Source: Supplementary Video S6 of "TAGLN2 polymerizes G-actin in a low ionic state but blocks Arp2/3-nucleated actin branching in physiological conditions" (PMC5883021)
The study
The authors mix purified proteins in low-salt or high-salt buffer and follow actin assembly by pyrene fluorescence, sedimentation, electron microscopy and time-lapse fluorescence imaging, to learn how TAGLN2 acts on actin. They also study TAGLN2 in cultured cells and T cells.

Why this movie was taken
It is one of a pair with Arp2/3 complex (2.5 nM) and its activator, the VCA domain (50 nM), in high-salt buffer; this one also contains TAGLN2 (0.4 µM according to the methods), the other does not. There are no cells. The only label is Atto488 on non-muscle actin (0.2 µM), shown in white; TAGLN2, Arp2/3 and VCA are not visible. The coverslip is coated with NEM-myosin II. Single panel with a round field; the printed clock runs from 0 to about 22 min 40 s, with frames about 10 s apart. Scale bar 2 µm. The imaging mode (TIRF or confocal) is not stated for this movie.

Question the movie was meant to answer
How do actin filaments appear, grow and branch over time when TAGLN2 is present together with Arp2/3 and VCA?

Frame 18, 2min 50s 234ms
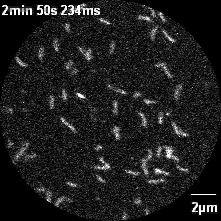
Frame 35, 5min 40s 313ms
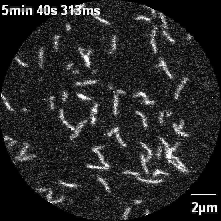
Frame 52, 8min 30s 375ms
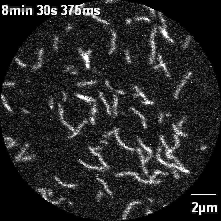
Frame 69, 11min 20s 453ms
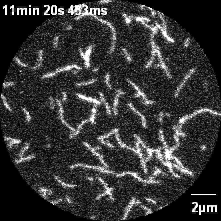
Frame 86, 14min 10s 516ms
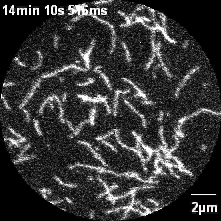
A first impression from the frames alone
Two successive junctions near 70° form a zigzag: a possible two-generation Arp2/3 branch. Seen: by 5 min 40 s a side arm leaves the upper end of this filament, at roughly 75° by eye. At about 8 min 30 s to 9 min a faint short filament appears at the arm's far tip. It lengthens to a little over 1 µm by 11 min 30 s and makes roughly 65° with the arm, forming a triangle-like zigzag. The notes treated only the first arm and did not discuss the second. Established: Arp2/3 daughters leave at about 70°. Inference: two consecutive angles near 70°, with the second filament starting as a spot at the junction, make this a better branch candidate than the V. However, both junctions are at filament ends, and the tip of the V's upper arm lies close by when the second filament appears, so a neighbouring seed or fragment is a real alternative.

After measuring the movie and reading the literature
Zigzag's second filament started apart, not as branch
In one zigzag of three actin filaments that looked like a branch growing on a branch, the last filament in fact appeared about half a micrometre from the side arm's tip, and the growing arm later passed it.

What could not be tested comes first: Arp2/3 is unlabelled, nothing moves, so neither a complex at the vertex nor co-movement can be checked. This report concerns one zigzag in one movie.

Arp2/3 branches start on an existing filament: the complex sits on the mother's side and the daughter grows from it (PMC10152144; PMC3762362). For a suspected branch, where its first point lies therefore matters more than the final angle.

The zigzag exists. A side arm leaves the upper end of the first filament and a third filament later lies near the arm's far end. The arm grows continuously from a bright vertex from about frame 26-29, at 79-84 degrees to the base of the first filament. That junction could be a branch, but it sits at the first filament's non-growing end and the vertex was a spot from the first frames, so it stays undecided.

The second junction fails the test set beforehand. The third filament rises from background at frame 47, about 7 min 40 s, earlier than first read. The arm's tip is then about 0.5 µm away, and signal between them is at background, 27-31, against 110-130 on the arm side. The arm grows on, draws level near frame 59 and passes it. Only then do the two look joined. The angle is mostly 49-58 degrees, not 65. Against this reading, the trough between them becomes shallow at times and nearly vanishes late, and a low angle alone cannot exclude a branch (PMC7522023). Neither undoes the detached start.

Such close starts are ordinary. An automatic count, not checked by eye, finds detached starts within 0.6 µm of an existing filament in 11 of 20 cases here, and without Arp2/3 in 2 of 8 (S3) and 9 of 15 (S4). By-eye examples in S3 grow from separate spots into a vertex of 61-68 degrees, while in S5 a daughter rises straight from a mother's side.

The source paper reports fewer junctions with TAGLN2 and shows this field in Fig. 5e, with the first arm visible but unarrowed and the third filament not yet present. By eye, the panels labelled 5 min look like about 6-7 and 9 min of the movie clocks; this is unregistered and a side remark.

I conclude that the branch on a branch is an appearance made when an arm grew past a separately started neighbour (about 92%). Whether that neighbour nucleated there or landed is untested. Interest is low; the lesson is that late stills on a crowded surface can show contacts that look like branches.

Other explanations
1. Two-generation Arp2/3 branch, about 3%. For: final shape, and Arp2/3 and VCA are present; the late trough nearly vanishes. Against: detached start, background gap, arm arrives later, angle below 70.
2. Branch on an unseen, out-of-focus part of the arm, about 3%. For: the tip could lift out of focus. Against: the spot lies about 5 px (0.4 µm) to the side of the arm's later path (inference), and the visible tip advances smoothly.
3. Fragment or branch from the V's upper side arm, about 2%. For: the short filament near (100,147) is close. Against: it stays about 6 px below when the spot appears. As a mere source of a fragment it is not excluded.
4. Noise, drift or splice: rejected.
5. First junction only: branch (about 35%) versus co-located seeds or contact (about 60%). The early vertex spot is 4.5-5.6 px wide against a median of 4.4 px for 30 early peaks, so width cannot decide.

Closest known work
Nearest opened: PMC5883021 (source, opened): same movie, fewer junctions with TAGLN2, and a low density of junctions without Arp2/3. Left as new: only the history of this one contact.
PMC3762362 (opened, passages): labelled Arp2/3 lands on a mother's side before the daughter grows; here the second filament starts off the arm.
PMC10152144 (opened, passages): VCA-activated branches start on mother sides, daughter's pointed end at the junction; linear filaments need SPIN90, absent here.
PMC7522023 (opened, passages): branch angle 74±8 degrees in controls, 48±15 on Myosin 1b. So 49-58 degrees alone cannot exclude a branch on a myosin surface, although NEM-myosin is a static tether (established knowledge).
PMC12618257, PMC8060441 (not opened, abstracts only): bidirectional SPIN90-Arp2/3 nucleation; review restating that TAGLN2 blocks branching.

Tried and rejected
Drift and repeated frames: none that matter. Early spot width as a test for two seeds: uninformative. Late trough as a stand-alone test: the first junction and the S5 branch also show mild dips, and the trough fades late, so it is weak support. Co-movement of junctions: not testable, nothing moves. Automatic birth count: thresholded and not checked by eye; it scored this filament as a detached birth with a 0.26 µm gap from mask edge to mask edge, smaller than the 0.5 µm tip-to-centroid distance. It does not separate movies with and without Arp2/3 (S5 16 of 31), so it shows only that close detached starts are common. Systematic vertex-angle counts and labelled Arp2/3: not done or not possible.

